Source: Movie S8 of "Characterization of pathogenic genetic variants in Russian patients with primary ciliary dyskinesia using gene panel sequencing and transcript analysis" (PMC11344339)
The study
The authors examine 21 Russian families diagnosed with primary ciliary dyskinesia, sequence a gene panel, analyse transcripts, and film ciliated airway cells from the patients.

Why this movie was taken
It is the recording for family 8, one per family. The proband is a 9-year-old girl homozygous for a frameshift variant (c.4231_4235del) in DNAH11, a dynein axonemal heavy chain gene. The caption says patient II1, but the text calls the proband II2; an affected sister is II4. Live respiratory epithelial cells were brushed from the airway (nasal or bronchial, not stated for this movie), put in saline under a coverslip and filmed by phase contrast with a 40x objective. There is no stain or fluorescent marker. The method records at 124 frames per second, in top and side views, for slow-motion viewing. The first and last frames show different views, so clips may be joined. No clock, labels or scale bar are visible in those frames.

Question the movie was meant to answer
Do the cilia on these cells move, and if so, with what stroke, range and coordination?

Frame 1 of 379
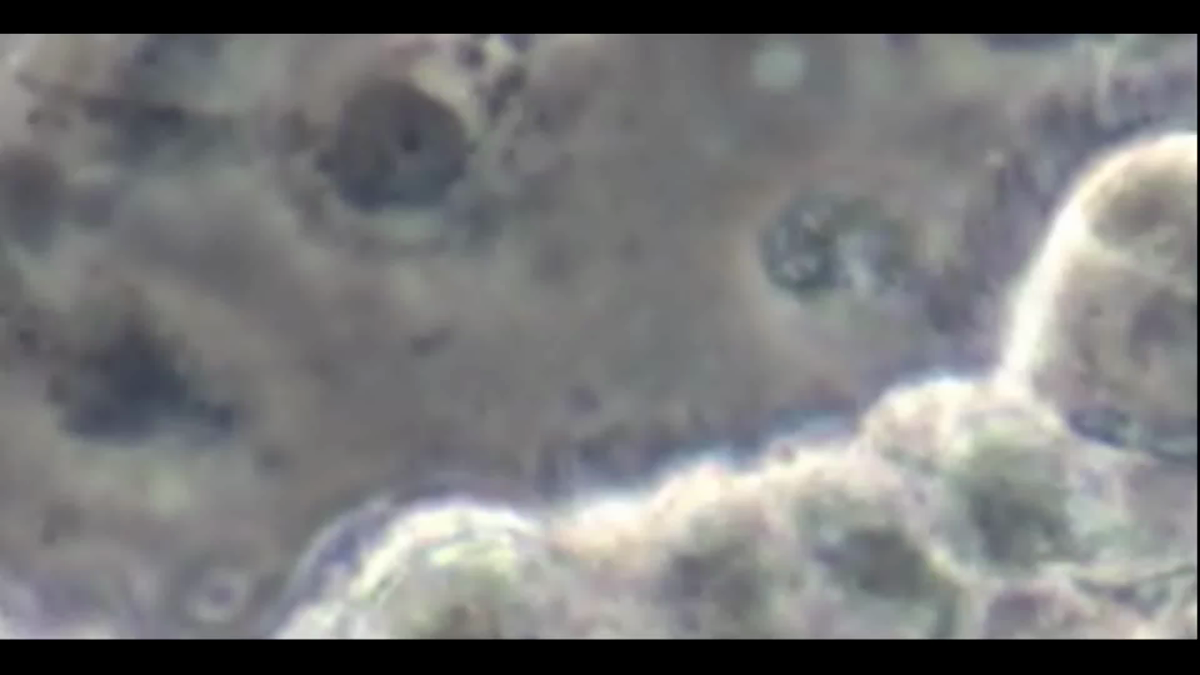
A strip of airway epithelium brushed from a girl with two truncating DNAH11 copies lies in side view, its free surface facing the saline. Its packed cells have dark bodies inside, probably nuclei, and bulge along this edge, the large cell at the end most of all. A blurred dark fringe borders the bright cell margin, most clearly along the middle of the strip and beside the large cell; this is probably the ciliary layer, though the phase halo hides the cilia's bases and single shafts are not resolved. Rounded cells and granular material, probably shed during brushing, lie in the fluid.

In healthy airway, each multiciliated cell carries a few hundred cilia. Their dynein arms use ATP to slide microtubule doublets, and linkages convert sliding into a bend, giving a fast power stroke and a curled recovery stroke, usually at 10 to 15 Hz and coordinated between neighbours to move mucus. DNAH11 is an outer-arm motor confined to the proximal axoneme, so its loss can leave ultrastructure looking normal. In other patients, such cilia often beat stiffly, over a small arc and sometimes unusually fast; some are still.

The cilia are therefore present but their motion is untested: one frame cannot separate beating from immotility.

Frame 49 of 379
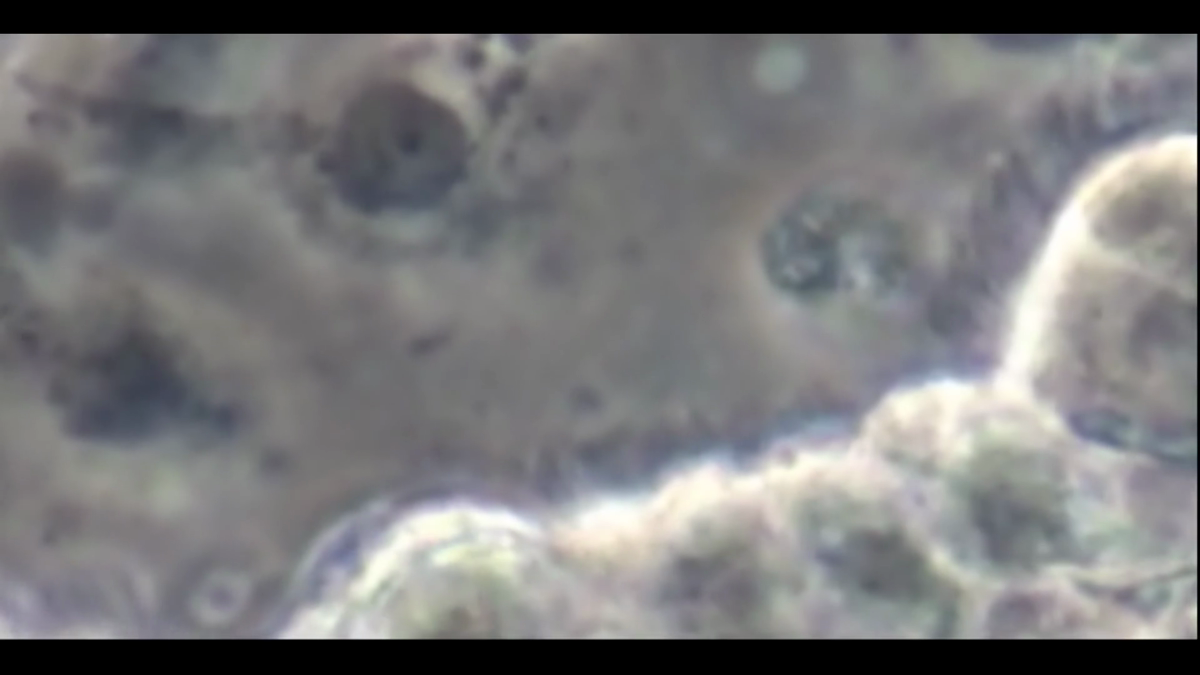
The cilia beside the large end cell are moving, but only over a short range. Their dark strands lean, bunch and spread differently every few frames, while the cell margin beneath them stays fixed. The changes come and go around the same position, and the outer edge of the layer shifts only slightly, so this is a small twitch or quiver, not a full power and recovery stroke. The flicker is about three times that of an equally textured shed cell nearby, so image noise does not explain it. The fringe along the middle of the strip changes much less.

Some dynein-driven sliding therefore probably persists, perhaps from inner arms and the distal outer arms that do not need DNAH11, while weak bending near the base could limit the sweep. In other patients with two altered DNAH11 copies, cilia with minimal residual movement are on record (PMC7690114). Rounded cells and small particles, even those close to the fringe, hold their places, so no net flow is evident, though they may be stuck to the glass.

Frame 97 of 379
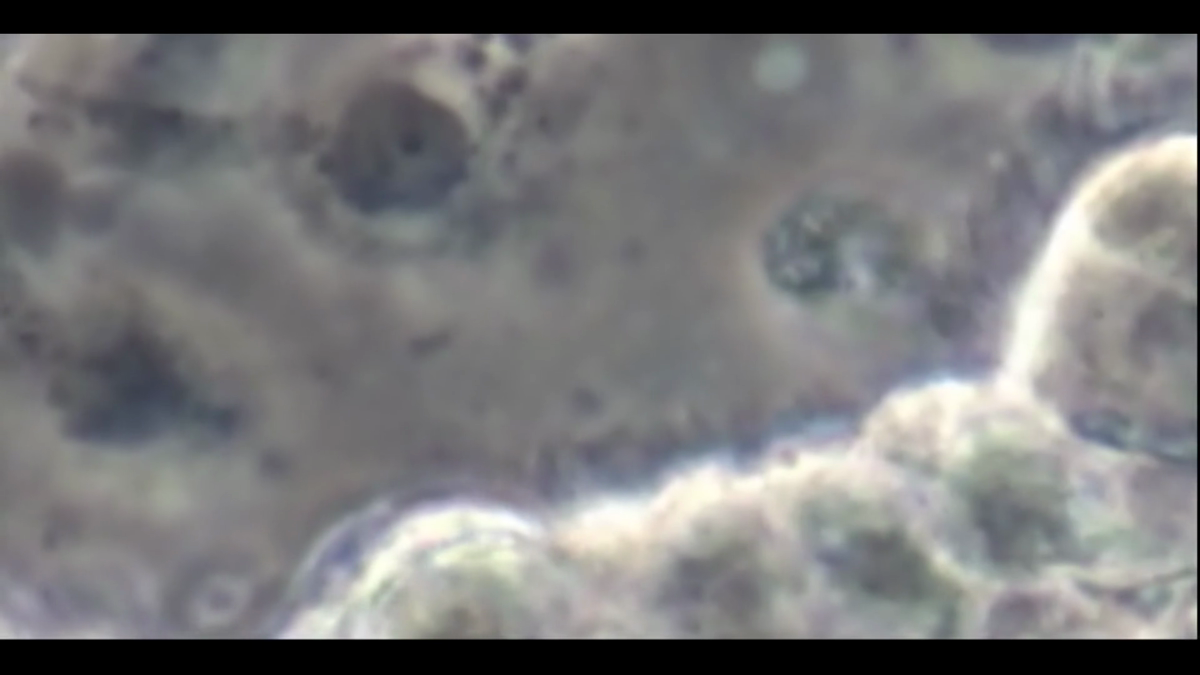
The cilia beside the end cell keep quivering through this interval, again without a full stroke. From one pair of frames to the next, their strands merge into a smooth band, sharpen into two or three separate shafts and lean slightly differently, then return. The layer's outer edge stays in place and no bend can be followed along it. The size of the quiver is about the same as before, and the fringe along the middle of the strip remains nearly unchanged.

These shafts are therefore stiff but not rigid. With little sliding force in the proximal axoneme, a cilium could stay nearly straight and only twitch, which would fit loss of DNAH11. The posture changes within a few frames, so moments compared at wider spacing can look deceptively alike.

The shed cells and particles again stay put, so the quiver produces no evident fluid transport.

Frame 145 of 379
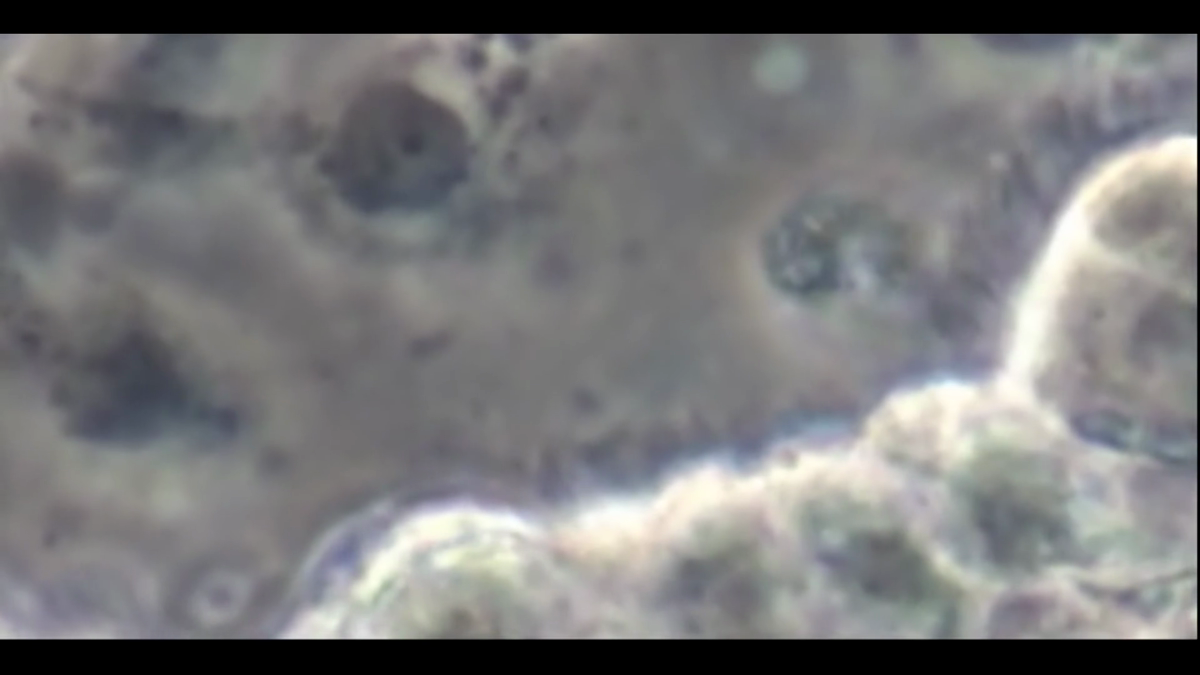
The end cell's cilia still quiver, now a little more strongly than before. Around frames 128 to 135, strands on its shoulder sharpen, shift their lean, then blur and return within a few frames, while the margin below them does not move. The strands nearer the strip keep bunching and spreading as well. The motion is several times larger than image flicker, yet it stays well short of a power and recovery stroke.

The twitching is irregular, but over the recording so far it tends to recur about every 8 to 9 movie frames. That corresponds to roughly 12 to 15 beats per second at the stated camera rate, which is within the usual range for airway cilia. The motors may therefore be cycling at a near-normal pace while producing little bend.

The fringe along the middle of the strip and the shed cells hold their places. Missing DNAH11 force in the proximal shaft could explain the small range, but brushing injury or low ATP would also reduce it, and this view cannot separate them.

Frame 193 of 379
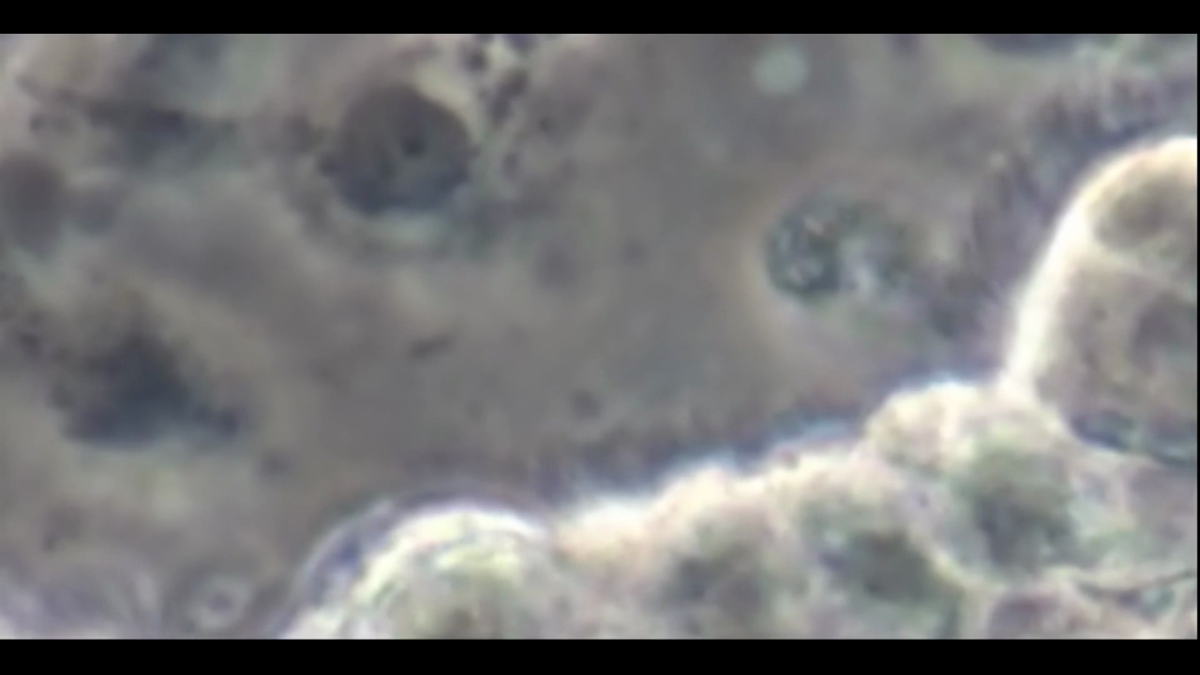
The end cell's cilia go on quivering at about the same small range. Strands beside the cell change spacing and lean every few frames, and those on its shoulder make another brief deflection around frames 157 to 162, darkening and shifting before they settle back. No bend travels along the layer and its outer edge stays in place, so this still does not amount to a full stroke.

The persistence matters: cilia that were dead or out of ATP should not keep twitching at several times the level of image flicker. Some dyneins are therefore probably still working in these axonemes, but without normal DNAH11 the proximal shaft may produce too little sliding to start a useful bend. Partial damage from brushing would look similar.

The fringe along the middle of the strip is nearly still, and the shed cells do not move, so neither a travelling wave nor fluid transport is evident.

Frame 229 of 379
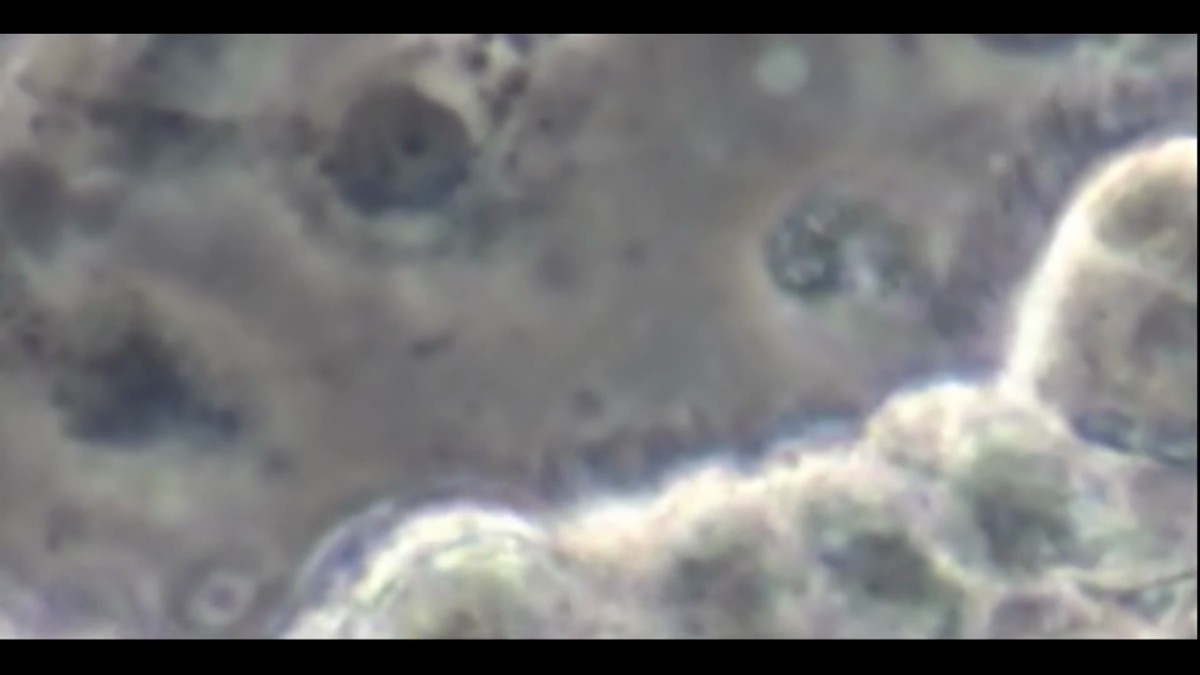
The end cell's cilia are still quivering as this clip ends, though slightly less than before, most clearly on its shoulder. Their strands separate and merge from frame to frame without a recognisable power or recovery stroke. The cilia in the middle of the strip, next to the small dome-shaped cells, do much less: short upright strands there sharpen and blur, but their reach and the outer edge of the layer barely change, so at most they make a tiny quiver.

Motility therefore differs along one strip. The end cell's axonemes keep some dynein-driven movement, while those in the middle are nearly immotile. All these cells carry the same DNAH11 variant, so the difference must come from something else, such as local injury, energy supply or the angle from which the cilia are seen.

A particle just beyond the middle cilia keeps its place, so no local flow is evident, unless it is stuck.

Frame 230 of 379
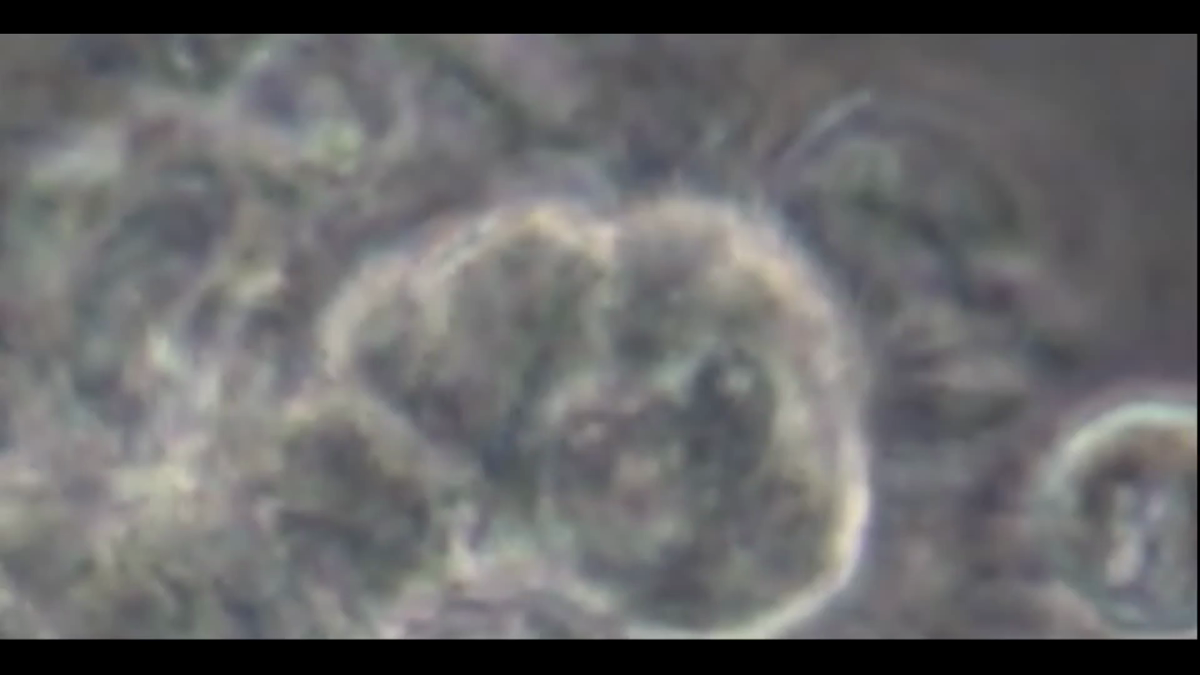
The recording now turns to another group of this girl's airway cells, so the abrupt change is a join between clips, not a cellular response. Several cells are packed into a rounded clump with a smooth outer margin and dark, granular interiors. Brushed epithelium often rounds up this way once it loses its attachment to the basement membrane.

Fine, slightly curved strands project from the clump's upper shoulder into the saline, and shorter ones stand near the cleft between its upper cells. These are probably cilia, seen here in profile. The streaky material along the side facing the neighbouring round cell could be more cilia out of focus, or mucus and debris.

This single moment says nothing about beating, but it offers a second test. If these cilia also only quiver, a defect shared by all her axonemes, as DNAH11 loss would cause, becomes likelier than damage confined to the first strip, though brushing could injure both.

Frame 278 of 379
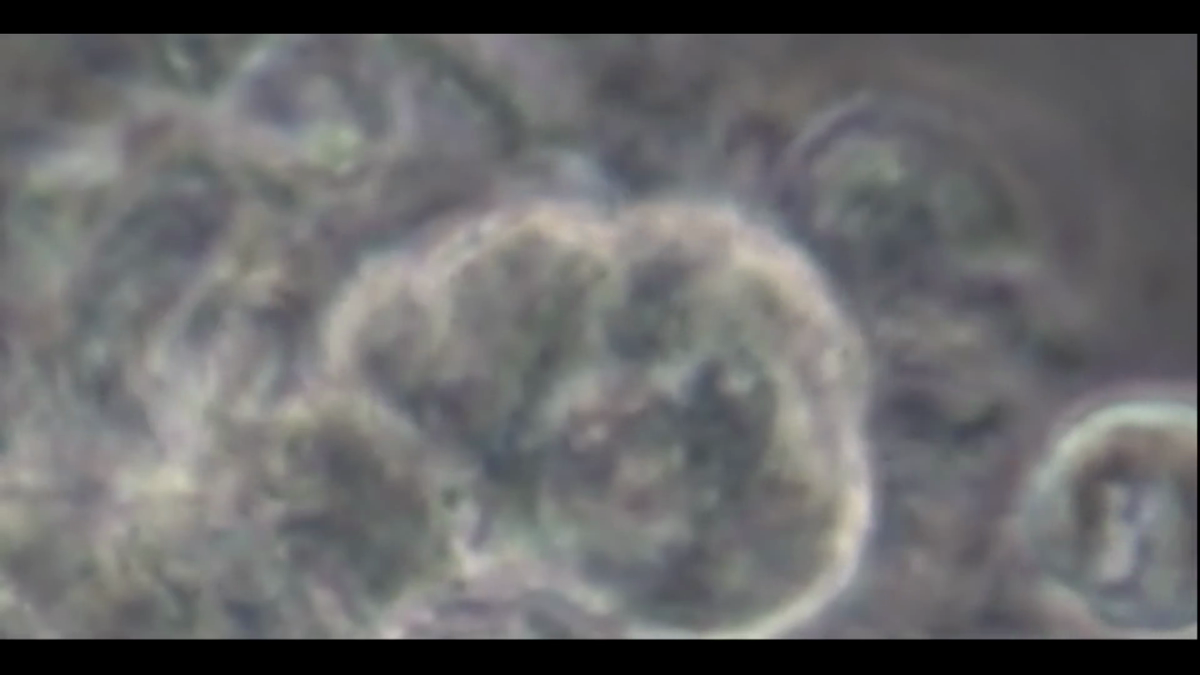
Cilia around this clump are beating vigorously, unlike the quivering ones on the first strip. On the side facing the round cell, a dark shaft or bundle reaches outward, arches, hooks its outer end and folds back toward the clump, and the same postures return about every 8 frames, roughly 12 to 15 beats per second at the stated camera rate. Healthy nasal cilia at room temperature beat at about 12 per second (PMC8305583), so the rate is near normal. Cilia at the upper shoulder and beside the clump's opposite lobe move as well; the curved edge at the shoulder that does not move is the rim of a faint neighbouring cell.

The round cell rocks with nearly the same rhythm. It swings along the clump's flank by about 7% of its diameter and its bright inclusion tilts by about 40 degrees, then both return. The cilia therefore push the fluid or the cell itself, but it goes back each time and is not carried away.

The other dyneins must still slide doublets strongly enough to bend these axonemes, so loss of DNAH11 has not made her cilia uniformly immotile.

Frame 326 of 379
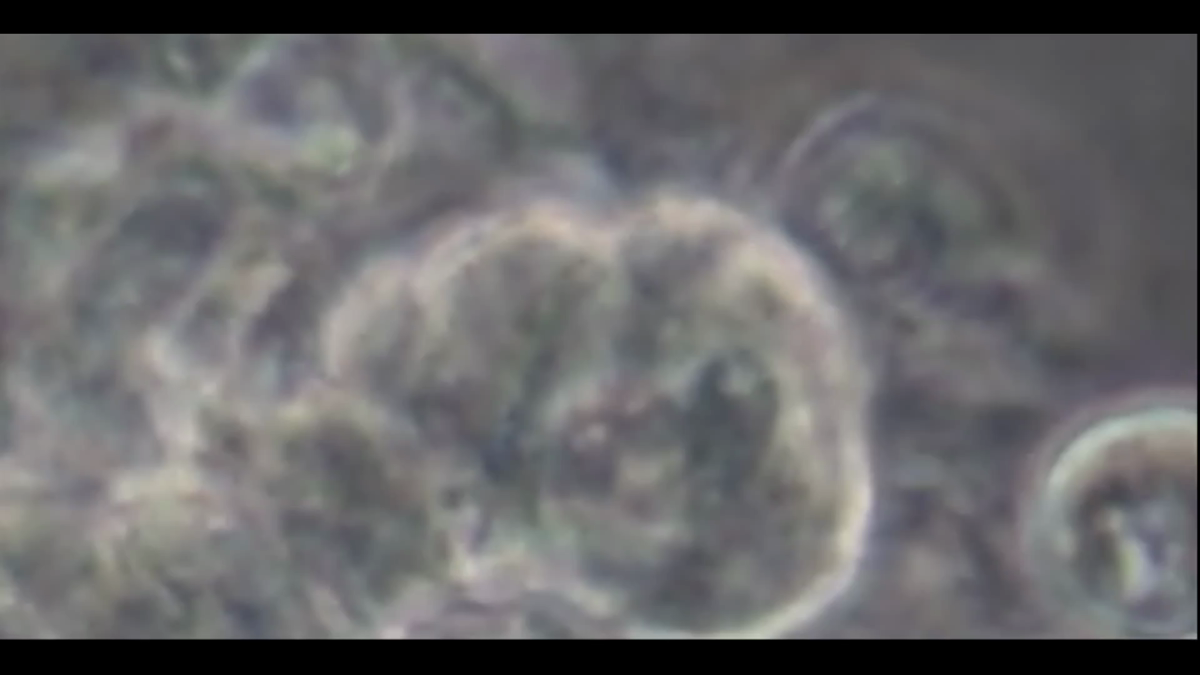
The clump's cilia keep beating at the same pace, about six cycles in this interval. Facing the round cell, they reach outward, arch over and hook back in each cycle, and separate slanted shafts can be picked out at some phases before merging into a smooth band at others. Fine strands at the upper shoulder also sway, at about the same rate. Beside the opposite lobe, the movement follows different rhythms, roughly 10 and 15 to 19 per second, so the cells around this clump are not synchronised.

The round cell rocks back and forth with every beat and its inclusion tilts to and fro; averaged over whole cycles, neither drifts appreciably. The clump's own margin trembles slightly at the rate of the nearby cilia, as expected of cells shaken by what they carry.

Inner arms and distal outer arms probably power this bending without normal DNAH11. The contrast with the first strip shows that motility varies between her cells, which also holds between and within other DNAH11 patients, from static to very fast cilia (PMC7690114, PMC4016480).

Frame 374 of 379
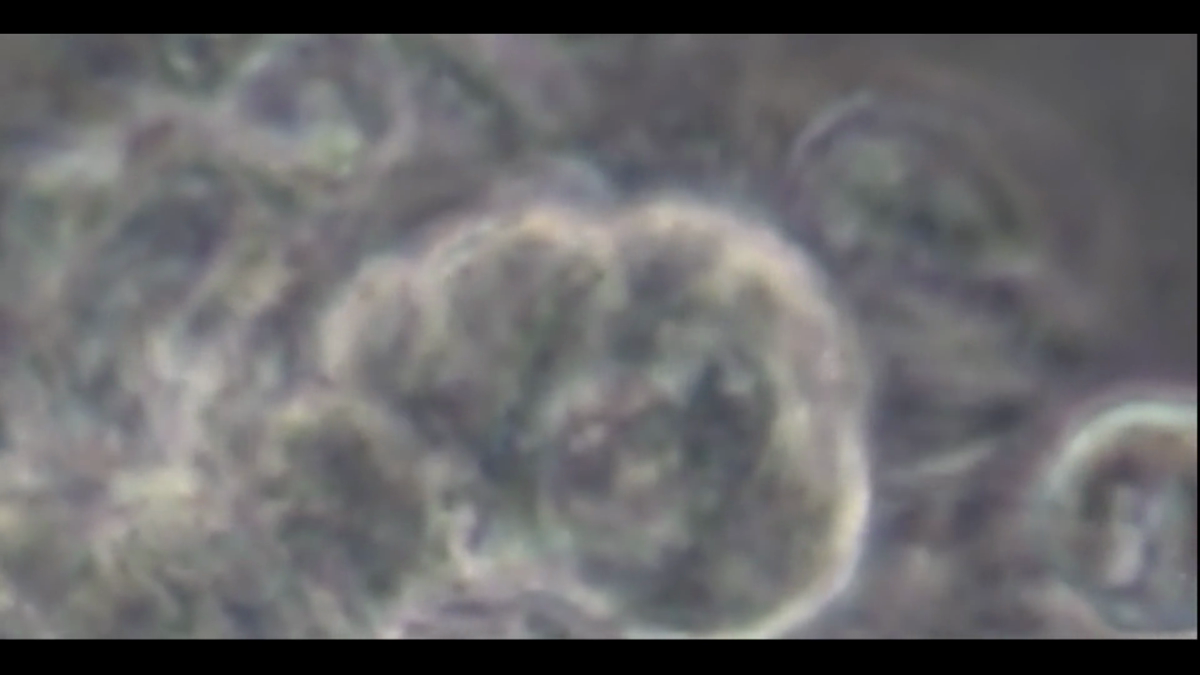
The cilia between the clump and the round cell complete a recognisable stroke in each cycle. Around frames 348 to 355, they stretch outward, sweep along the flank while nearly straight, then curl their outer ends, fold close to the clump's margin and swing back to extend again. That sequence probably represents a power stroke followed by a curled recovery stroke, although several shafts overlap and one cilium cannot be followed from base to tip. The reach is broad, not the small arc seen on the first strip.

The round cell moves with it: it is pushed quickly along the flank during the extended phase, over about three to four frames, and returns more slowly while the shafts curl. Repeated kicks with nearly equal returns explain why it rocks in place and is not transported.

Shafts within this patch bend together, so local coordination exists. Dyneins that do not depend on DNAH11 can evidently produce a strong bend here, and brushing injury or another local difference may explain why the first strip does so much less.

